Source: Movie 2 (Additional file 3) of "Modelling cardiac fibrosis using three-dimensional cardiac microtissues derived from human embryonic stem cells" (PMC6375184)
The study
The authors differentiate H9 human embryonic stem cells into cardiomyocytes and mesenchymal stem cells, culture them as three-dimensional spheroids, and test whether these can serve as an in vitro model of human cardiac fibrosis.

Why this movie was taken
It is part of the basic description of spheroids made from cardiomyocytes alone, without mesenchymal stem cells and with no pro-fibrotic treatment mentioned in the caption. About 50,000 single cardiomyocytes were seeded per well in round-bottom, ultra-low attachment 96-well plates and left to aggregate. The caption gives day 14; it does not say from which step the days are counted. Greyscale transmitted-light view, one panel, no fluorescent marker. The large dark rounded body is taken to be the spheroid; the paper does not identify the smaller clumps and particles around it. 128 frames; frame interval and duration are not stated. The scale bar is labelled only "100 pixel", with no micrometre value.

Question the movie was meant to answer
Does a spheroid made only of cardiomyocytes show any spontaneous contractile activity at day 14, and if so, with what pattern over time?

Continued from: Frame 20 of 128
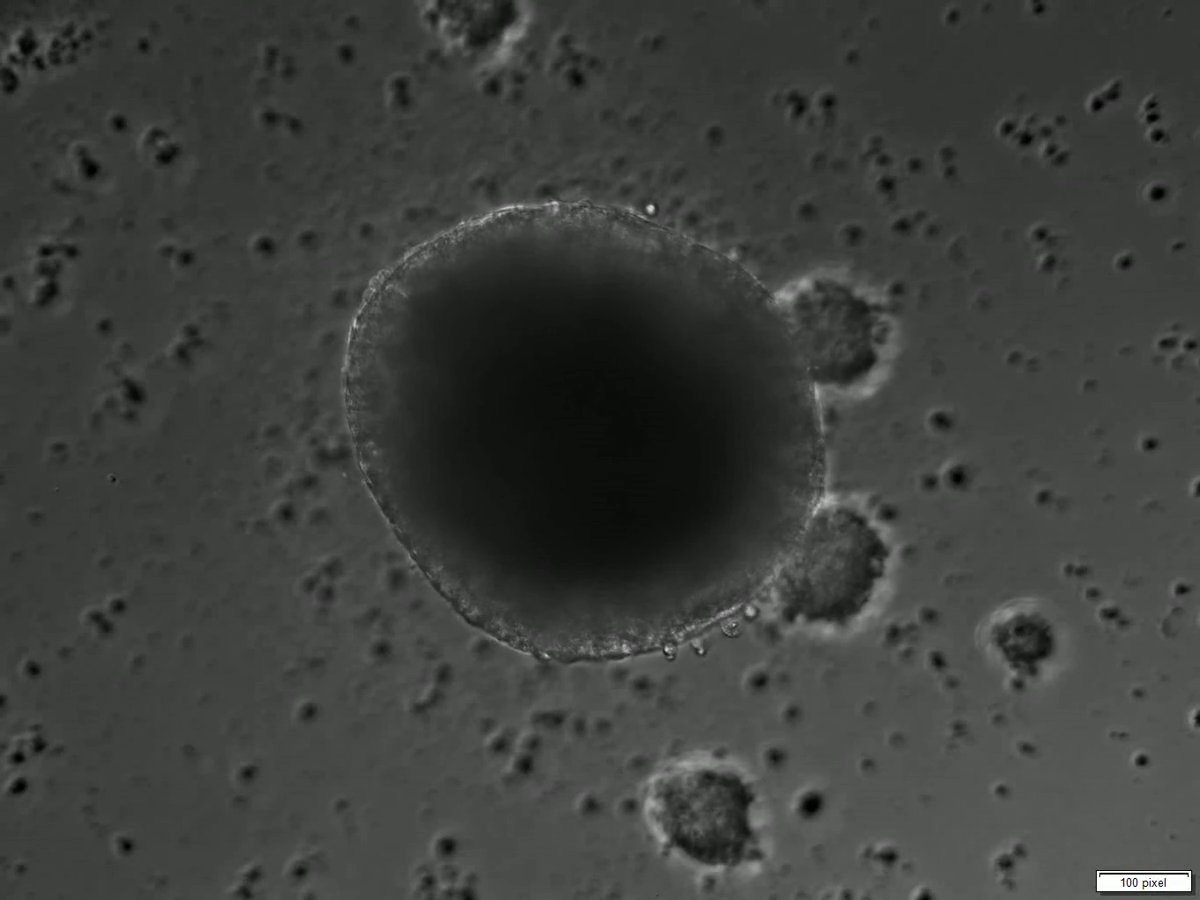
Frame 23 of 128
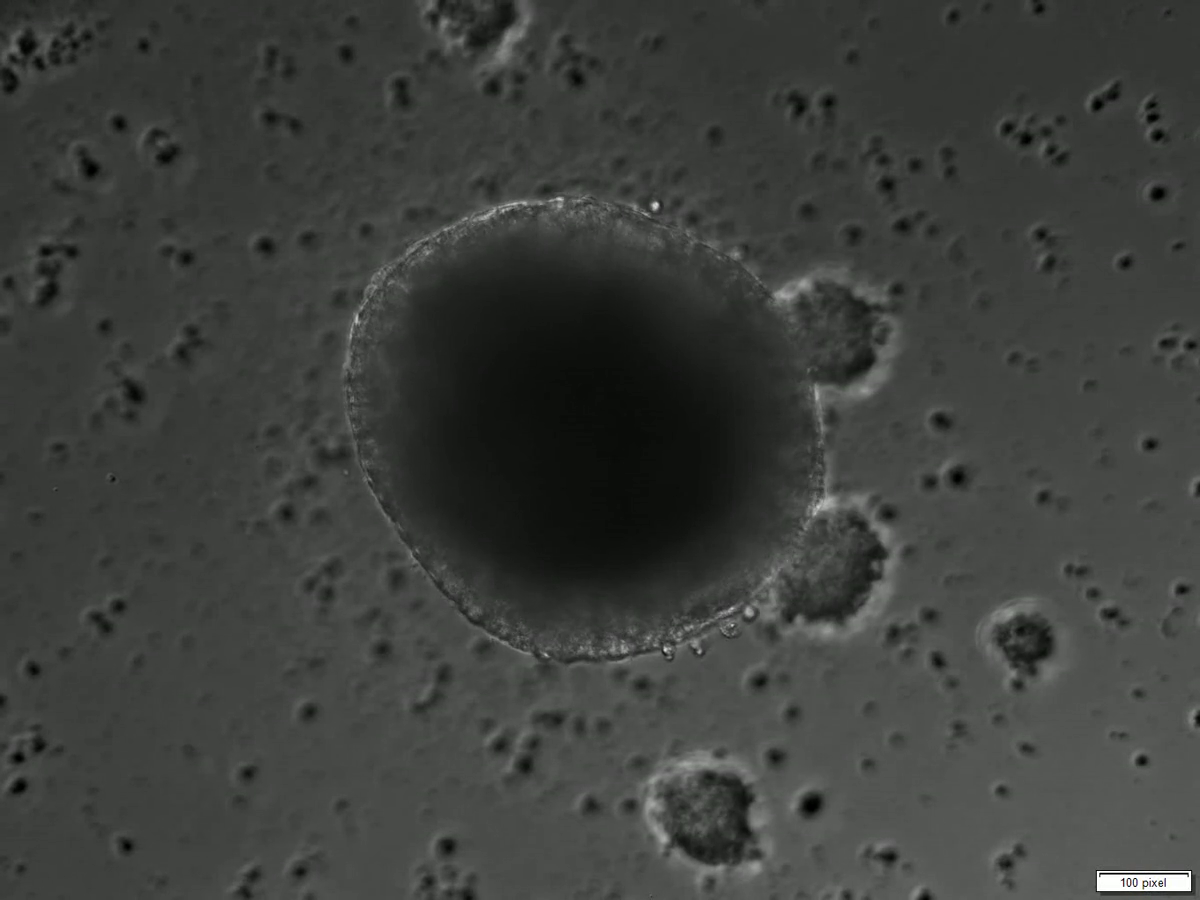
The microtissue has returned to rest and fired a third contraction. The small cells or blebs by the lower flanking clump and the one on the upper rim finish moving back by frames 21 and 22, and the outline is almost still. In frame 23 the upper rim lifts, the lower cells slip toward the free side, and the free side starts sliding toward the bottom edge, all within the same frame. The loose particles stay put.

This stroke begins about nine frames after the second, matching the first interval, which supports self-paced firing at a fairly steady rate. Near-simultaneous onset on all the borders that can be followed is what well-coupled cardiomyocytes should show, since an action potential spreading through gap junctions would cross a tissue this small in much less than one beat. No leading border can be picked out, so the position of any pacemaker remains unknown.

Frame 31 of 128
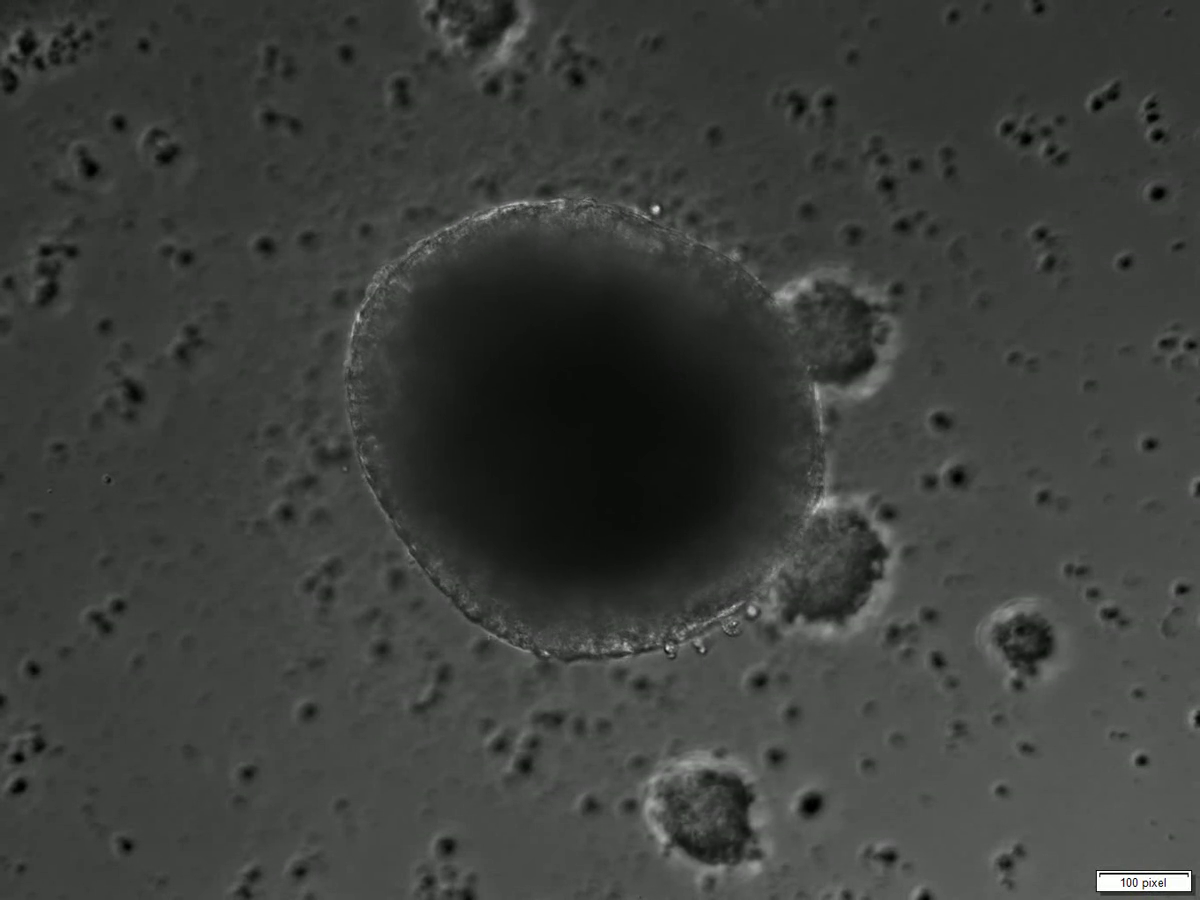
The microtissue has completed its third contraction and relaxed fully, so its spontaneous activity now looks like a steady rhythm. The round cell on its upper rim was far out by frame 24 and furthest at frame 25, sank gradually through frame 28, dropped back in the next frame and was almost still in frames 30 and 31. The free side again stayed out longest, returning mainly over frames 28 to 30. The cells by the lower flanking clump went toward the free side with the stroke and came back toward the flank.

The rim rests in the same position as before each earlier stroke, so calcium removal between beats is probably fast enough for full relaxation. The first three strokes began about nine frames apart with none missed or added between them, as expected if one pacemaker region, or a well-coupled group of self-pacing cells, sets the rate for the tissue through gap junctions. Without a frame interval, the rate in beats per minute stays unknown.

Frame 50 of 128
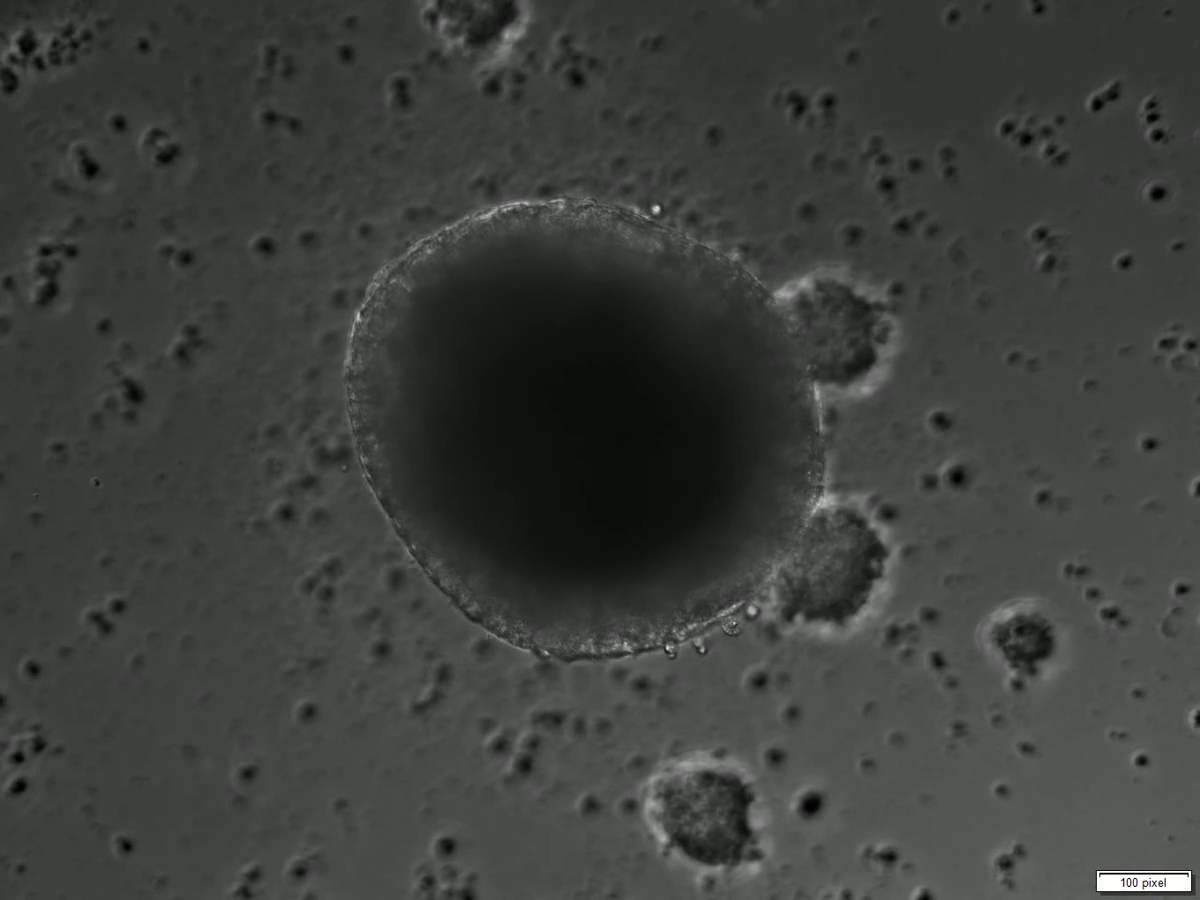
The microtissue keeps beating at the same pace and with similar strength. It contracts again at frames 33 and 42, and at frame 50 it is at rest, its rim nearly matching frame 31, so there is no sign of contracture building up. The two strokes come about ten and nine frames after the ones before them, a difference close to what the frame spacing can resolve.

Each cycle is asymmetric. The upper rim springs out within about two frames, by frame 43, then sinks from about frame 45 and is fully in by frames 48–49. Its round cell moves inward first and toward the clumps mainly after frame 47, and the free side again returns late, so the staggered relaxation is a stable feature.

The upper flanking clump shifts very slightly toward the main tissue as the rim springs out and goes back by frame 49, while nearby particles do not move. It is therefore probably attached, and is being pulled rather than beating by itself. Steady amplitude suggests that calcium release and reuptake are balanced from beat to beat, with self-pacing cells probably setting the rate.

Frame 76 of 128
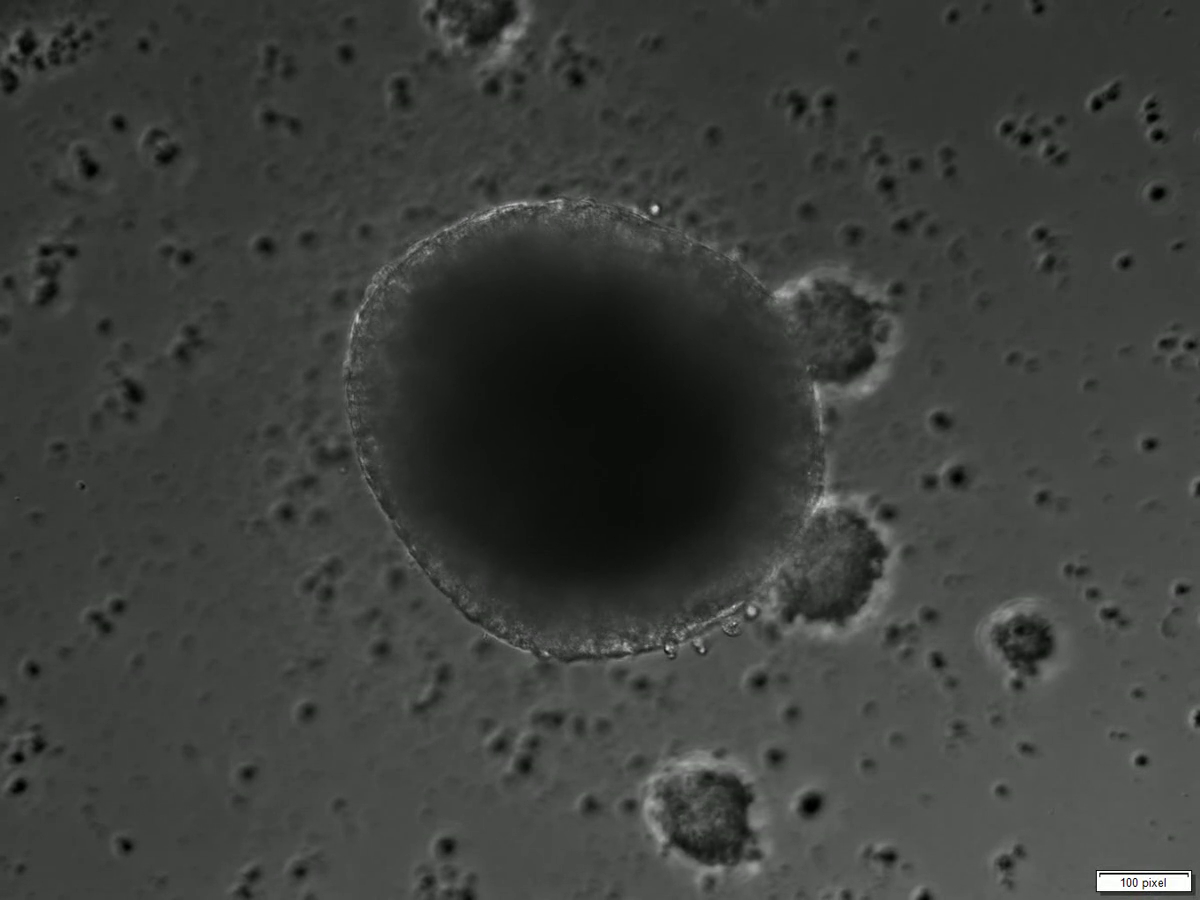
The microtissue keeps beating at a steady rate and with similar strength. It contracts at about frames 51, 60 and 70, nine to ten frames apart, and rests again at frame 76 with its rim nearly matching frame 50, so fatigue or growing contracture is not evident. Self-pacing cells probably still drive the tissue through gap junctions.

In the last of these beats the rim is almost still over frames 67–69, springs out in one step between frames 69 and 70, then sinks over frames 73–75, its round cell moving inward first and toward the clumps later. Stillness, a sudden stroke and a slower return are the profile of a cardiomyocyte twitch, with rim-in as rest. The lower rim shortens by about 7% during the stroke while the outline widens, so part of the active shortening lies within the viewed plane. Because tissue volume is nearly constant, the widening also implies shortening or thinning along the viewing axis, which this view cannot measure. The upper flanking clump is again tugged slightly toward the tissue as the stroke begins.

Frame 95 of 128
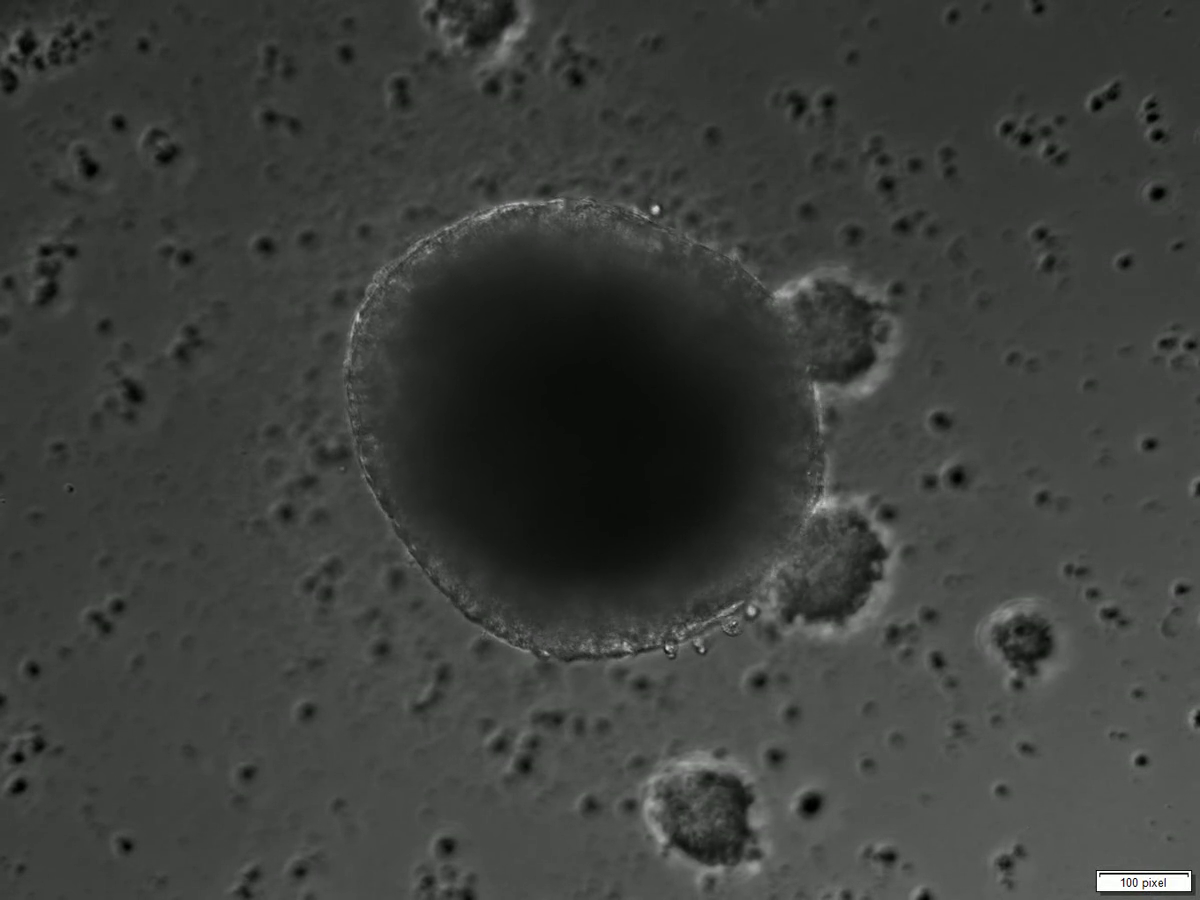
The microtissue is still beating steadily, with no visible rundown. It contracts at about frames 79 and 88, and its resting rim at frame 95 nearly overlays its frame 76 position. The similar amplitude and matching endpoint suggest that self-pacing cells still drive the tissue and that calcium reuptake keeps pace with release.

The stroke is asymmetric again. The upper rim springs out over frames 87–89, most of it by frame 88, begins to sink by about frame 91 and is back in by frame 94. The cells by the lower flanking clump slip toward the free side over 88–89 and return by 94–95. The same asymmetry in every cycle makes coarse frame timing an unlikely cause. All borders leave rest within a small fraction of a frame of one another, whereas their returns are spread over one to two frames. Synchronous onset points to an active stroke triggered across coupled cells, and the looser return to passive relaxation that depends on local stiffness and calcium removal. Rapid outward recoil is harder to reconcile with this, though no force or calcium signal confirms it.

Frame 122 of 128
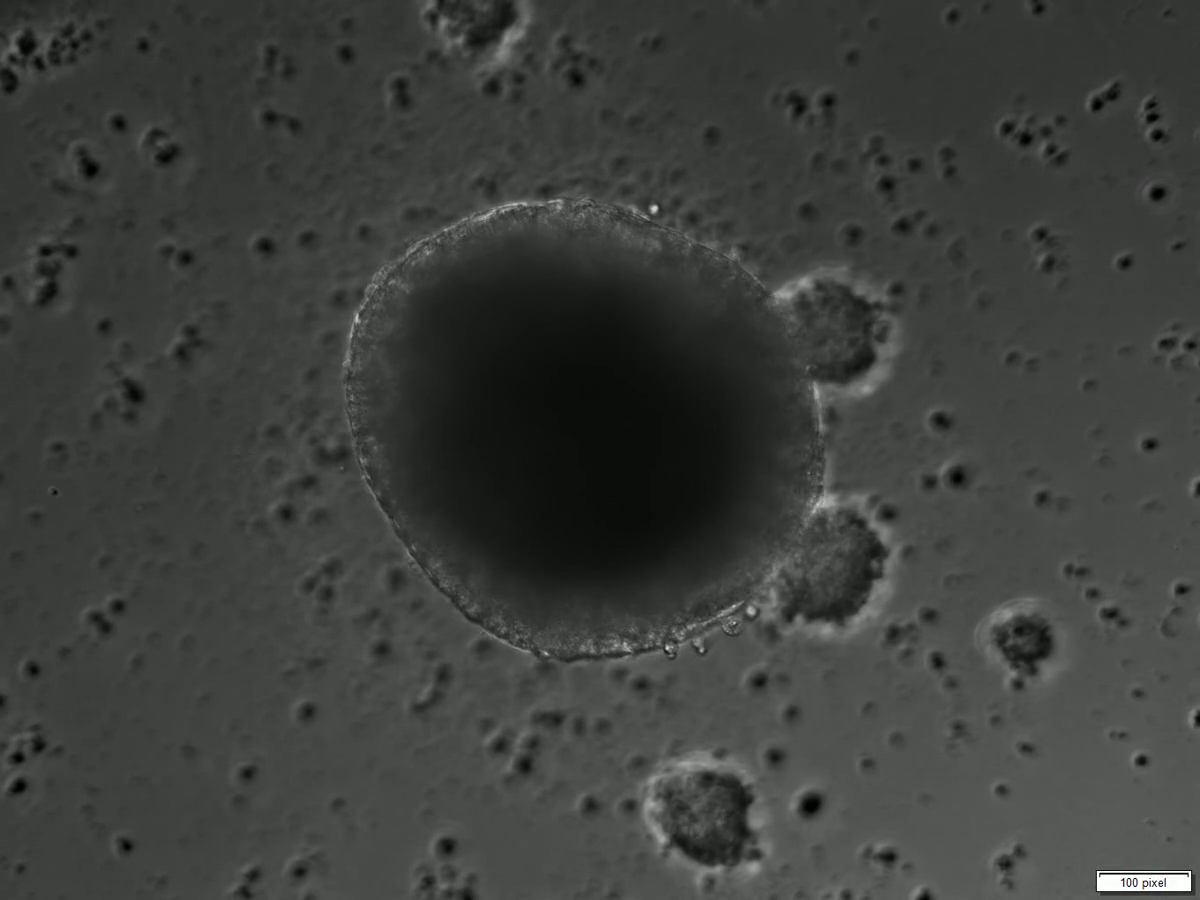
The microtissue keeps beating at an unchanged rate, with similar strength and no visible shift in its resting shape. It contracts at about frames 97, 106 and 116, and the outline at frame 122 nearly matches frame 95, except that the round cell on the upper rim has not quite finished returning toward the clumps. Across all strokes so far the mean spacing is about 9.2 frames, with single intervals between 8.9 and 9.8. Such regularity supports one dominant pacemaker region, or well-coupled self-pacing cells, with calcium release and reuptake probably in balance.

Within the last cycle, the upper rim stays in and nearly still over frames 113–115, jumps out in one step, peaks at frame 117, then sinks over 118–121. The lower rim again shortens by about 7% and the outline widens by about 1.5% in area. The upper flanking clump shifts a little toward the tissue with the stroke, so it is mechanically linked to it. Rim-in is therefore best read as rest and the outward jump as active shortening, although a force or calcium signal would be needed to prove it.

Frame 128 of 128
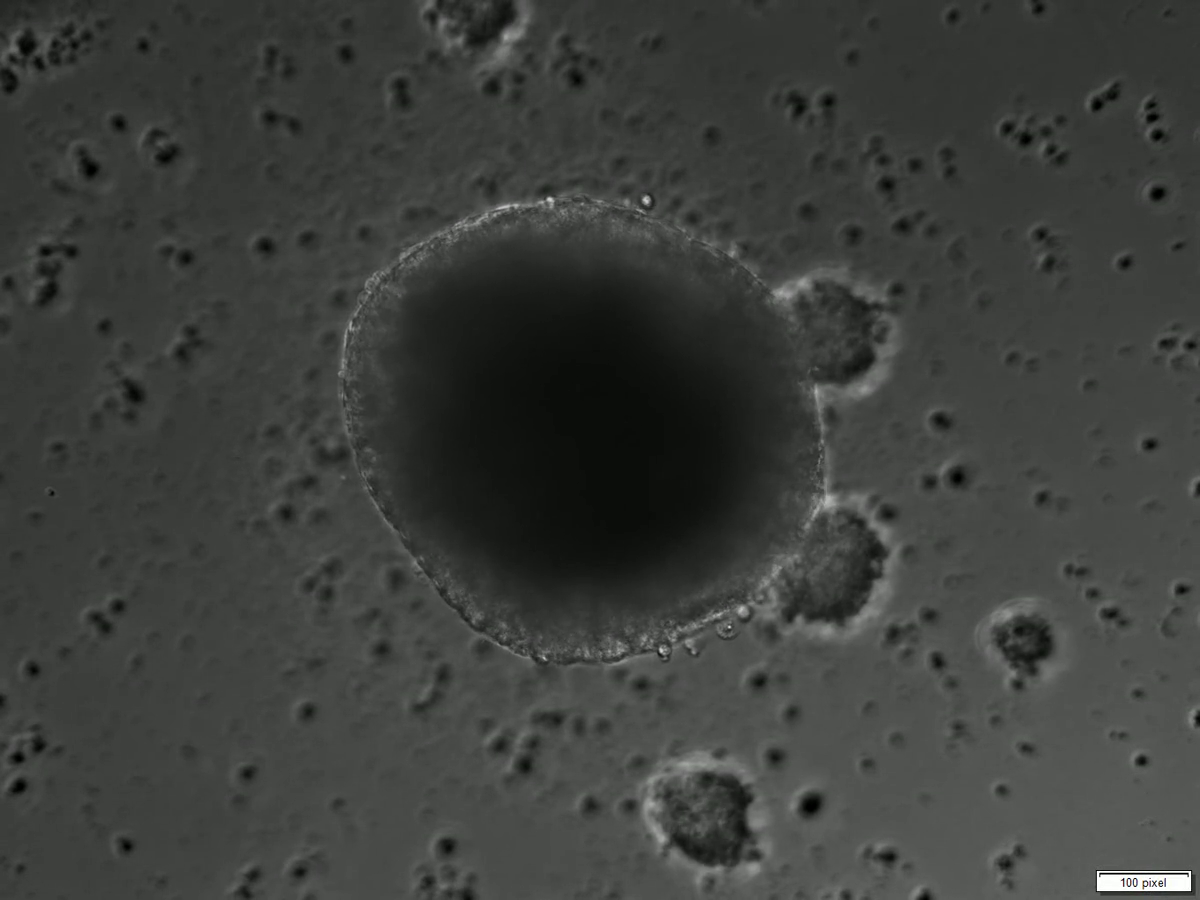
The microtissue fires one more beat and is still going as the movie ends. Its upper and lower rims are nearly still through frame 124, then the upper rim jumps outward at 125, nine frames after the previous jump. It peaks at 126 and is already sinking in 127 and 128. The small cells on both rims slip toward the free side, and the free and bottom edges also end further out.

The round cell on the upper rim changes from a bright point to a ringed profile while the loose particles keep their focus, so it probably moved or tilted along the viewing axis. The tissue thus deforms in depth as well as in the plane, which fits a contraction that widens its outline. A simple roll would not make the two ends of the lower rim slide toward each other, as they do again here.

The movie therefore shows rhythmic activity without mesenchymal cells or a reported stimulus, about nine frames per beat and of similar strength throughout. Coupled, self-pacing cardiomyocytes are the likely source; calcium and voltage were not measured.

